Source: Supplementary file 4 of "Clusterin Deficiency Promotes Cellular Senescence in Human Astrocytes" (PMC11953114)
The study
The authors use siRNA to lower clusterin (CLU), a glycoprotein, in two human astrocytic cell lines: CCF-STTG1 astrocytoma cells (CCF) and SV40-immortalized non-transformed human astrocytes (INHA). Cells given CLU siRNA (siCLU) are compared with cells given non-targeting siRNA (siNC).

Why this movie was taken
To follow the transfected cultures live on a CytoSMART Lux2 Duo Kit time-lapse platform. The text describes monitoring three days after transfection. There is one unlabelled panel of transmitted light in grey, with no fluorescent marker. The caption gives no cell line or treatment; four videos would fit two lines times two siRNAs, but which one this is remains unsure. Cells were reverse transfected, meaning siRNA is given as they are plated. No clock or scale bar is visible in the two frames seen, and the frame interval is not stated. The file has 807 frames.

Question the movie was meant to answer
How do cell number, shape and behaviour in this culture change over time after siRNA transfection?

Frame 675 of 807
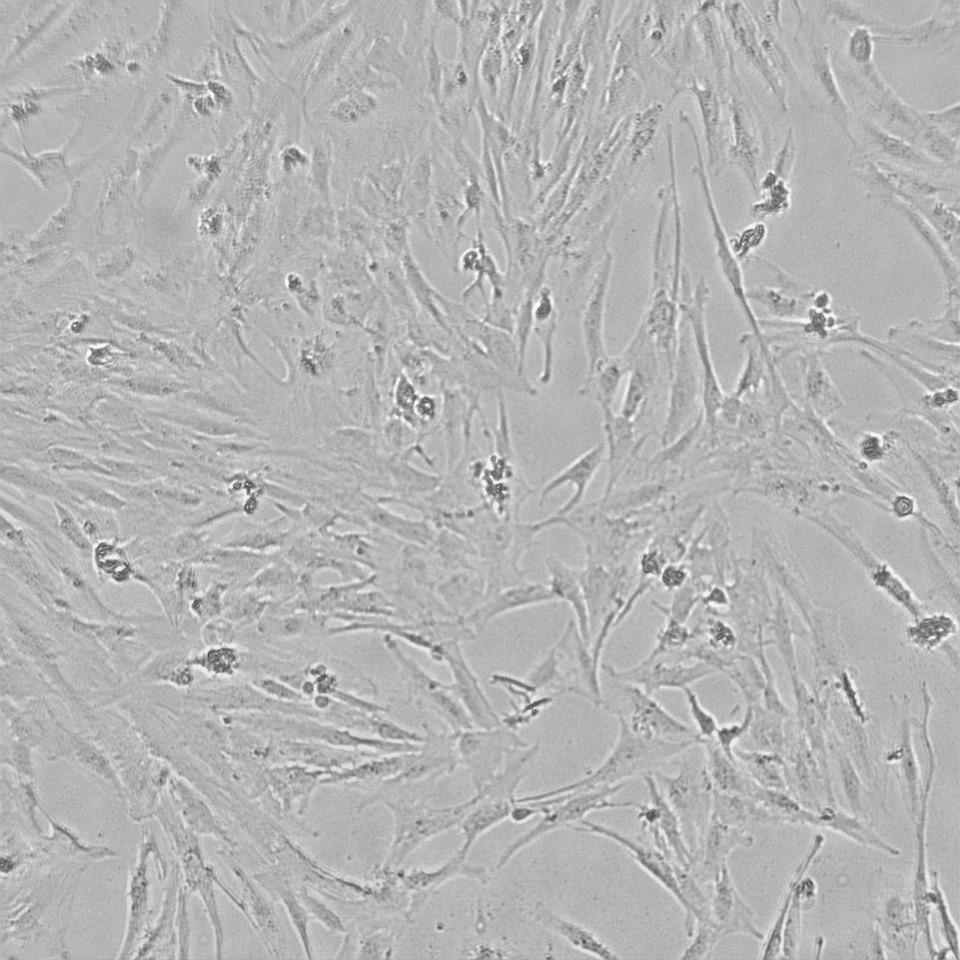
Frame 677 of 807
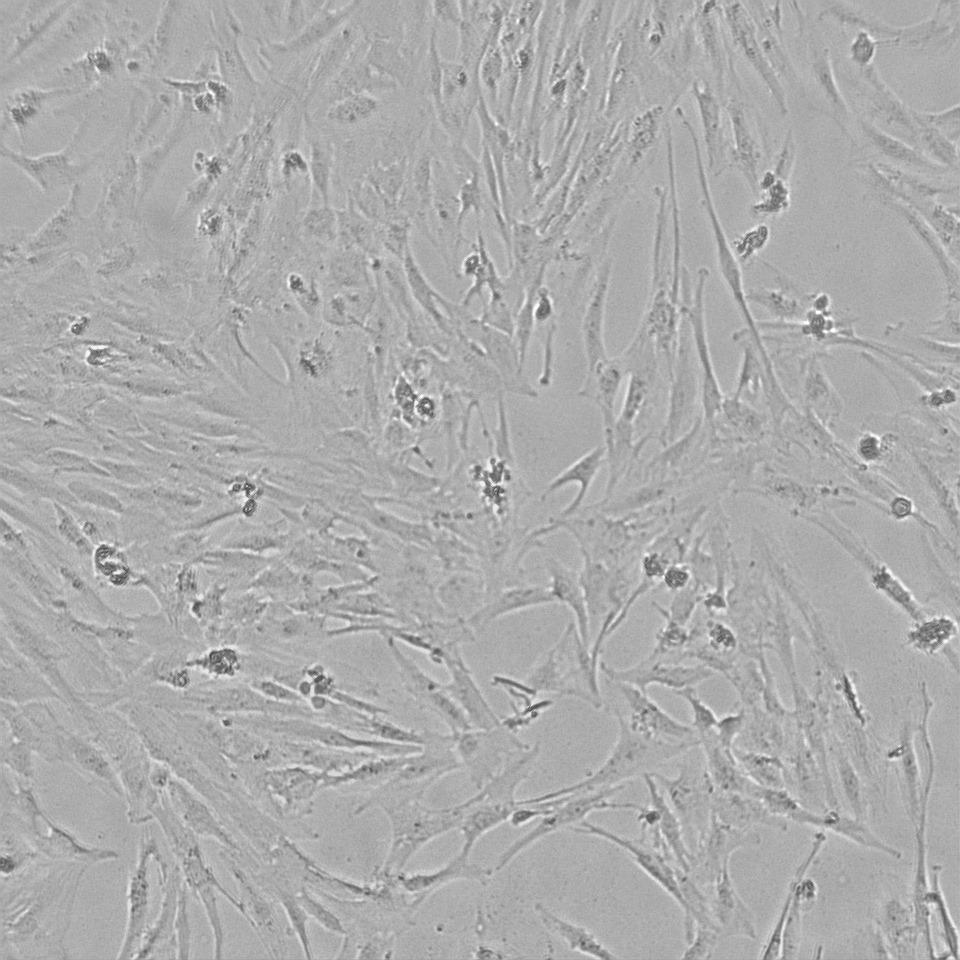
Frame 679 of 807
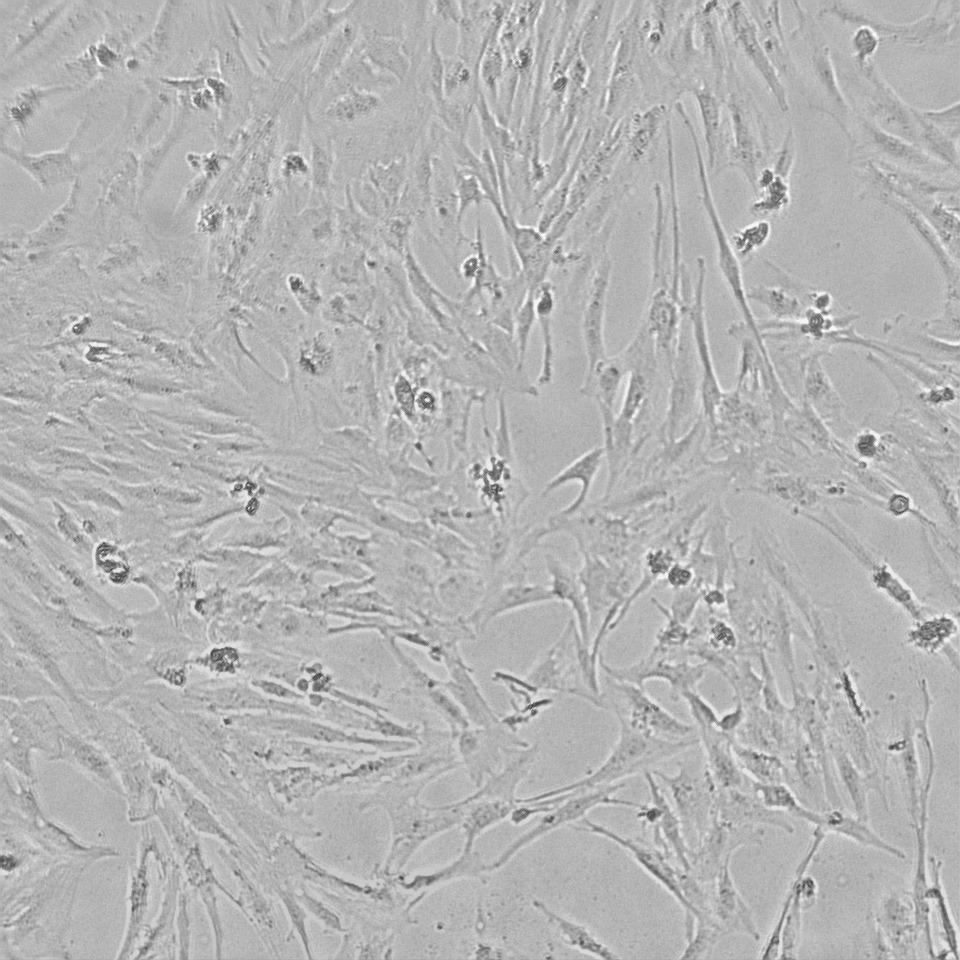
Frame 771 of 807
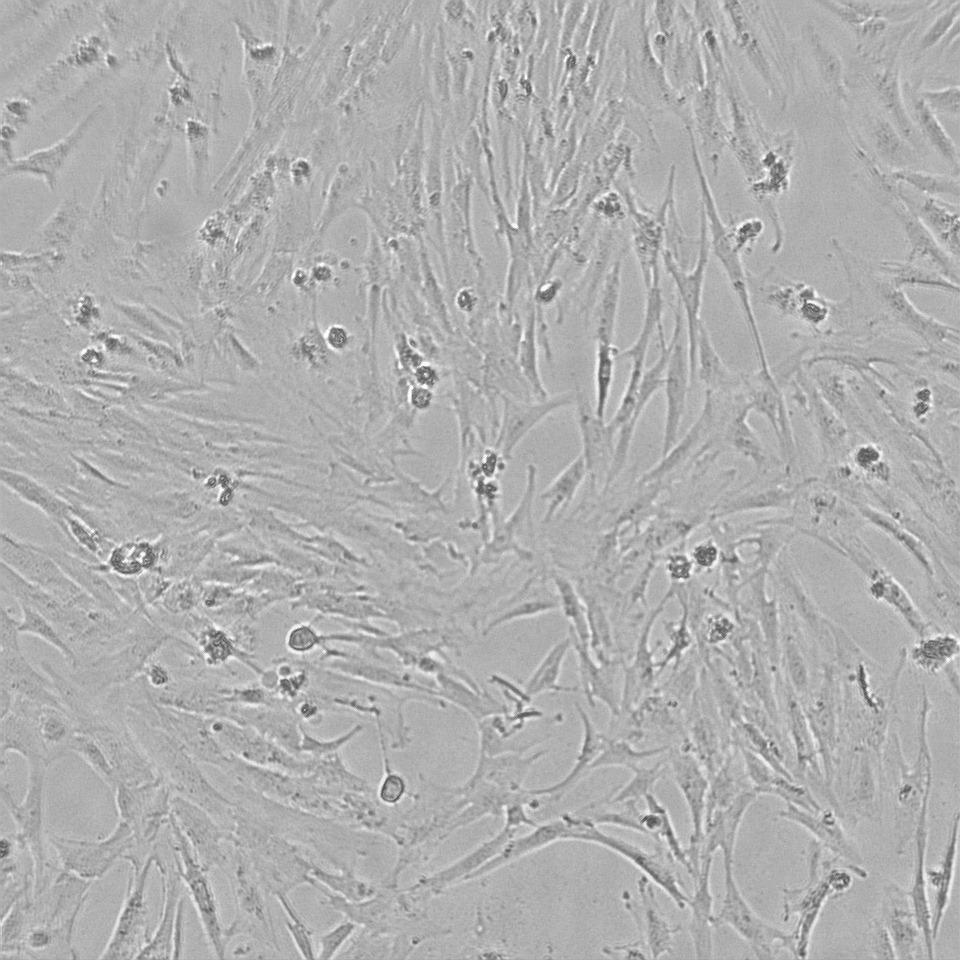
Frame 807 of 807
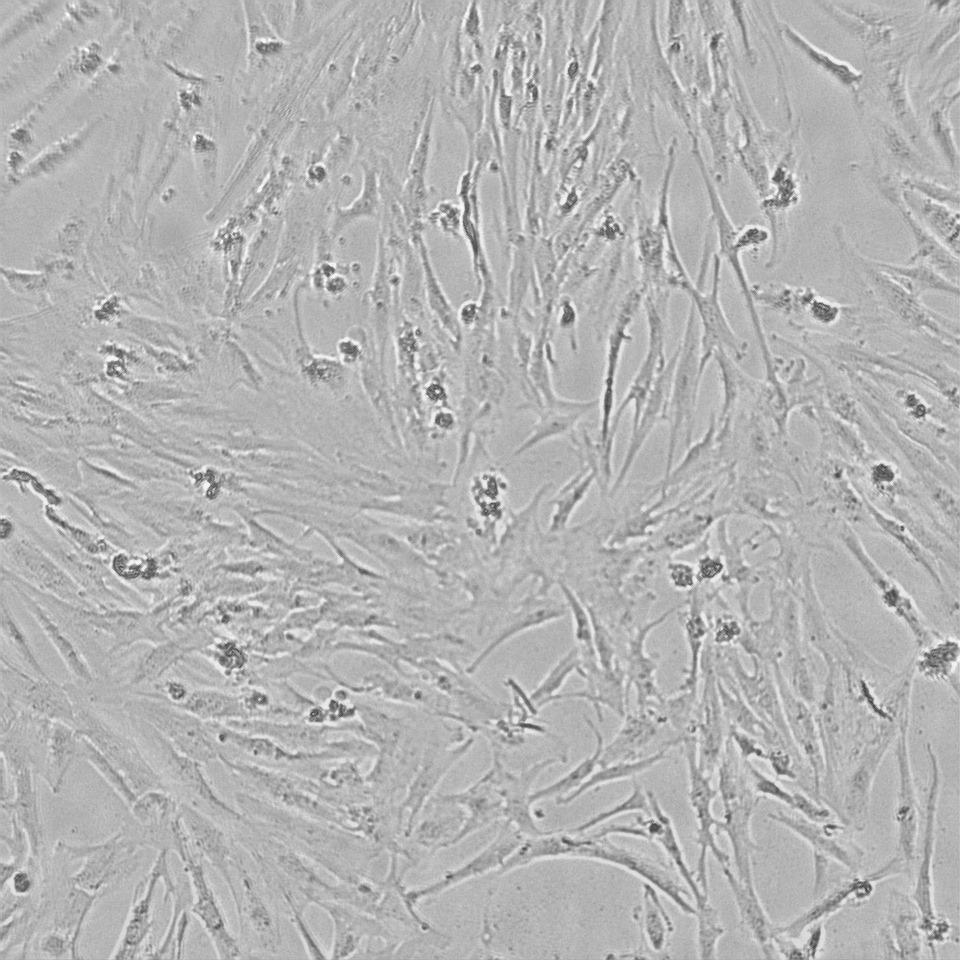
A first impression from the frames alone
One mitosis gives three bodies that all respread. Seen: a spread cell snaps into a sphere, stays round to about 695, is three bodies at 699-703, and all three send out processes and spread around one point by 719. Established: extra centrosomes or a tetraploid mother can form a multipolar spindle, and three-way products are usually aneuploid. Inference: a tripolar division. It is notable that all three products re-adhere, because such daughters often die or fuse later. SV40 large T or tumour background could cause it without any clusterin effect. Unlabelled light cannot show that each body has a nucleus.

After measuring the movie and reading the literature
One astrocyte-line cell divides into three surviving cells
In this film one of about 60 dividing human astrocyte-line cells splits at once into three cells instead of two, and all three settle back down and are apparently still alive when the film ends, a rare but well-known type of faulty division.

What cannot be shown comes first: the movie has no DNA, spindle or centrosome label, so a nucleus in each product and a multipolar spindle are inferred. The visible event is a clean three-way cell division, 1 of about 60 divisions read in this movie.

A spread cell at the edge of the lower gap rounds up at frames 683-685, still tethered by a long retraction fibre. It stays one sphere until 695, becomes a trefoil at 697 and is three bodies meeting at one point at 699. No neighbour joins in, and image shifts are only small vertical jitter. The bodies take about 43, 31 and 26% of the summed area, so none looks like a mere bleb. All three extend processes by 711 and spread by 719.

I followed them further than the first reader. Between 719 and about 745 two of the daughters lie edge to edge and could be mistaken for one cell. From 747 a gap appears, and three separate, live-looking cells can be followed to the last frame. Their identities through the contact period are inferred.

To place the event I ran a ring-shaped template over all four movies and read each candidate by eye. This movie gave about 59 two-way or probable two-way divisions and one clean three-way one. The other three gave about 50 two-way divisions and no clean three-way one, so no difference between movies can be claimed. Two other long-rounded cells in the main movie became lobed and seemed to fall back to one body; they are ambiguous.

Some measurements do not help the tripolar reading. Its round phase was 12 frame numbers against a median of 4, but three other events were longer, at 18-20. The mother was not clearly oversized, and its earlier history could not be traced. A tetraploid mother, extra centrosomes or SV40 T antigen are therefore untested causes. The paper's large G2-labelled fraction in control INHA cells is compatible with tetraploid cells, no more. The movie's treatment is unlabelled and its vigorous growth looks like a control, so there is no basis for a clusterin effect.

The source paper does not mention abnormal divisions in its text, Figs 1 and 2 or supplement text; its videos are cited only for growth arrest. The phenomenon is well known. Spontaneous tripolar mitosis in MCF10A occurs at 1-2% with 99.4% survival, and HEK293 shows about 1% multipolar mitosis. One in about 60 with three surviving daughters fits those reports, so survival is not surprising here. What remains new is one label-free example in a human astrocyte line.

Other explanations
(1) Normal two-way division beside an unrelated rounded neighbour: about 1%; the single sphere itself becomes trefoil and no second round body is near at 685-697. (2) Bipolar division with one large anucleate cytoplast or bleb: about 7%; against it are areas of 43, 31 and 26%, full respreading and about 54 further images of apparent survival, but nuclei are not seen. Blebs elsewhere in this movie are short-lived and irregular. (3) Two quick sequential bipolar cuts: about 2%; the trefoil appears in one image, though the sampling could hide a very fast sequence. (4) Fusion of two daughters after a true three-way cleavage: about 10%, a question of fate only; contact at 719-745 suggests it, the separate outlines from 747 argue against it. (5) Clusterin knockdown as cause: under 5%; treatment unlabelled, n = 1.

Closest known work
Nearest: PMC13325660 (opened, passages read): spontaneous tripolar mitosis in MCF10A at about 1-2%, with 99.4% of such cells surviving more than 24 h or to next mitosis; same event, similar rate and same good survival, different cell type and far larger numbers. What is left as new is only one label-free example in a human astrocyte line. PMC2289843 (opened, passages read): multipolar mitosis in cancer lines and adenovirus-transformed HEK293 (1%), prolonged metaphase, highly variable chromosome segregation; labelled DNA, not astrocytes; it also cites rare clonal survival of such daughters. PMC3208627 (opened, passages read): live tripolar mitosis in p53-deficient tetraploid cells; most daughters said to die later but a few survive. PMC3382600 (abstract only): multi-daughter division under confinement. PMC6721694 (abstract only): heat-induced multipolar divisions. My few searches returned no three-way division in human astrocyte lines and no clusterin link; this is not proof of absence.

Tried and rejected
Tracing the mother back for a failed division or two nuclei: contrast before about frame 655 is too low. Mother size as a sign of tetraploidy: uninformative. Round-phase length as a marker: not specific, three events were longer. Fusion of two daughters: suggested at 719-745, not upheld later. Further tripolar events at frames 131, 381, 409, 431 and 777 of the main movie and 203 and 313 of file 3: not clean. Minutes cannot be given, since the frame interval is unstated. Counts are one reader's hand classification, unblinded, and the detector misses some mitoses, so the rate is approximate.

